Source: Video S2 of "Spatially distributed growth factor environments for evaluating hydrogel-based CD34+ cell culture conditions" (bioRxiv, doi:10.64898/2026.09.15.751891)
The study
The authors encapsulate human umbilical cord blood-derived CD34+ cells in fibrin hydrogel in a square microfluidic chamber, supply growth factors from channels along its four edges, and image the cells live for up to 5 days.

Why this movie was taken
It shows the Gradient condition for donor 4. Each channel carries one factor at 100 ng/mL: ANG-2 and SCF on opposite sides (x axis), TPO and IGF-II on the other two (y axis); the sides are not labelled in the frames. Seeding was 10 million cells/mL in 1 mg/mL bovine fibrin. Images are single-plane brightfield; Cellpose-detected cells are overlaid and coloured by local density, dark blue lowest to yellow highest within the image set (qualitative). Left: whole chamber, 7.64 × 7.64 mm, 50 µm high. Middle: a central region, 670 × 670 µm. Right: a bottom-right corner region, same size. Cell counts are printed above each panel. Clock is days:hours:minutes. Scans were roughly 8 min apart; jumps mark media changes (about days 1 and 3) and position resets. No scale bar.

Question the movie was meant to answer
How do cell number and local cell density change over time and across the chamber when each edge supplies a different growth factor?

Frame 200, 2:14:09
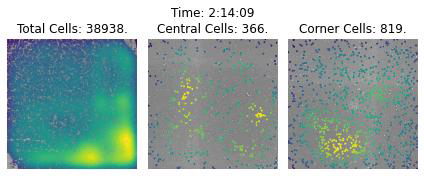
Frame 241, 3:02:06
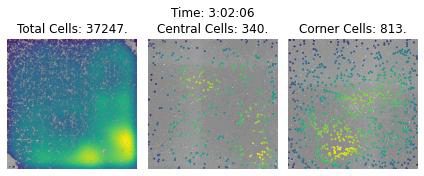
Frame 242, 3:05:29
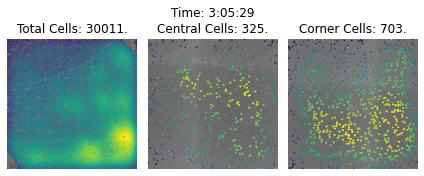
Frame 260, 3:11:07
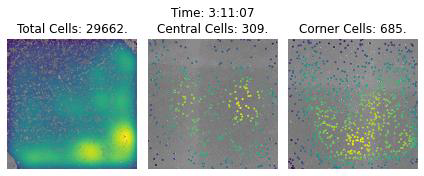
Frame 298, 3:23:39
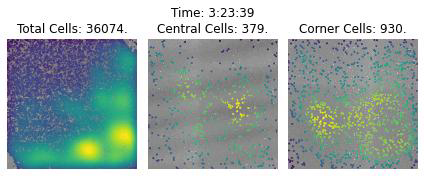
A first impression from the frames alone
A faint oblique line appears after the day 3 interruption along the edge of the sparse territory. From 3:05:29 to about 3:11-3:13, close-ups show a thin, slightly curved line of pale gaps running obliquely across the interior. The sparsest cells lie beyond it, on the side away from the dense corner. It is not evident at 3:02:06, and the notes do not mention it. A fold, tear, lifted gel margin or liquid front caused by the exchange could displace cells from the focal plane or alter factor transport, helping explain both the 19% count drop and the later thinning there. This is inference. The line is faint at this resolution.

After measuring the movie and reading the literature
Oblique line after media change looks optical
In one culture chamber, after one of its two media changes, a curved bright line about 7 mm long marked the edge of a temporarily darker part of the image and faded within hours; it was not a strip emptied of cells, and its physical cause, perhaps a liquid film or condensation, could not be tested.

CD34+ cells in this chamber do best near the SCF and TPO edges and thin toward the ANG-2/IGF-II corner. The first reader saw a faint slanting line on the sparse side after the day 3 media exchange and asked whether damaged gel explained the count drop and the thinning.

What could not be tested comes first. There is no raw brightfield or z-scan, so the line's depth and cause are unknown. This is one event: 1 of 2 exchanges in the single Gradient chamber available, and 0 of 2 other movies, neither a strong control.

The line is real. Its contrast exceeded 7 flank-SD in 11 of 11 frames from 242 to 252 and in none of the 42 preceding frames. It runs about 7 mm from the left to the top edge, across tile seams, and beats shifted copies of its own shape. It is lost by about 3:10.

It marks the edge of a darker territory. After separating cell colour from background, 54 of 54 corner-side blocks were darker than the other side's median, against 14 of 54 just before the exchange. The step of about 9 grey levels fits best at the line, outlasts it, and is gone by frames 269-276. The line is bright in 7 to 8 of 10 segments. It is not generally emptier of cells: the median gap excess was 0.010, whereas an injected cell-free line gave 0.15-0.17.

Some measurements point the other way. The left segments are weak, and one right-end segment does have more gap. A small gap excess (0.044) appears after the line is lost. The day 1 exchange darkened the image too, without a line or such a step.

A film or condensate edge in the light path fits best (about 0.6, inferred); a short-lived gel lift remains possible, and a tear is unlikely. Fig. 6B.iii shows no oblique gap.

The causal link is not supported. Printed counts also fell away from the line (corner panel -14%, central -4%), but the total fell more (-19%), so unmeasured loss beyond the line is not excluded. Manual counts also fell in the chamber centre, 120 to 89, so segmentation failure alone is not enough. The rebound within about ten hours suggests that part of the drop was visibility. The density gradient existed before the exchange, has no extra step at the line, and the later thinning is steepest roughly 0.7-1.6 mm beyond it.

The paper plots the drop and cites exchange and position reset; the passages and figures read do not mention the line. Refraction by liquid surfaces over cultures is known. What remains is a technical warning for this one recording: treat the hours after the day 3 exchange with caution.

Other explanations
1) Gel fold, partial lift or gel/liquid boundary in the chamber (0.22). For: follows an exchange, bounds a territory, bright rim with a second strand; liquid currents were seen by the authors in 0.5 mg/mL fibrin (supplement text). Against: this gel is 1 mg/mL, the line does not move, no general cell-free strip, no extra density step at the line. A lift could itself alter brightness, so it is not excluded.
2) Scratch or residue brought into focus by the z reset (0.08). For: fixed position, fading by focus drift. Against: does not predict a one-sided grey step (54 of 54 blocks).
3) Tear emptied of cells (0.06). Against: gap test with injected control; Fig. 6B.iii, captioned as cells directly after exchange, shows no oblique gap. For: one right-end segment with more gap.
4) Seam, compression or noise (0.04). Against: oblique and curved, 11 of 11 frames vs 0 of 42, shape null.

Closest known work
Nearest opened: PMC10082838. Same: a liquid surface in the light path refracts illumination and changes image contrast without any change in the cells. Differs: phase contrast, microplate wells, a stable meniscus. What is left as new is only that a chamber-crossing, hours-long boundary occurred once in this fibrin chip after an exchange, a technical note. Not opened, seen in search listings: PMC11972447 (same meniscus problem), PMC11427668 (evaporation and condensation of water vapour in PDMS chips, but PCR heating and bubbles), PMC5943362 (focus in bright-field time-lapse). Six searches found no paper with this line; that does not prove absence.

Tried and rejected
Chroma-based gap mapping failed because of chroma subsampling blocks. Raw brightness percentiles could not separate gaps from bright background. A first five-segment unmixing was noisy: before the exchange one segment already read +28 on the line, so it was replaced by block statistics, ten segments, shifted-curve nulls and an injected gap in the same frames. StemSpan was a weak control because dots hide the background. An earlier argument that the count loss was too uniform for gel injury was dropped: -4%, -14% and -19% are not uniform. Absolute density cannot be compared across frames because the colour scale is relative.

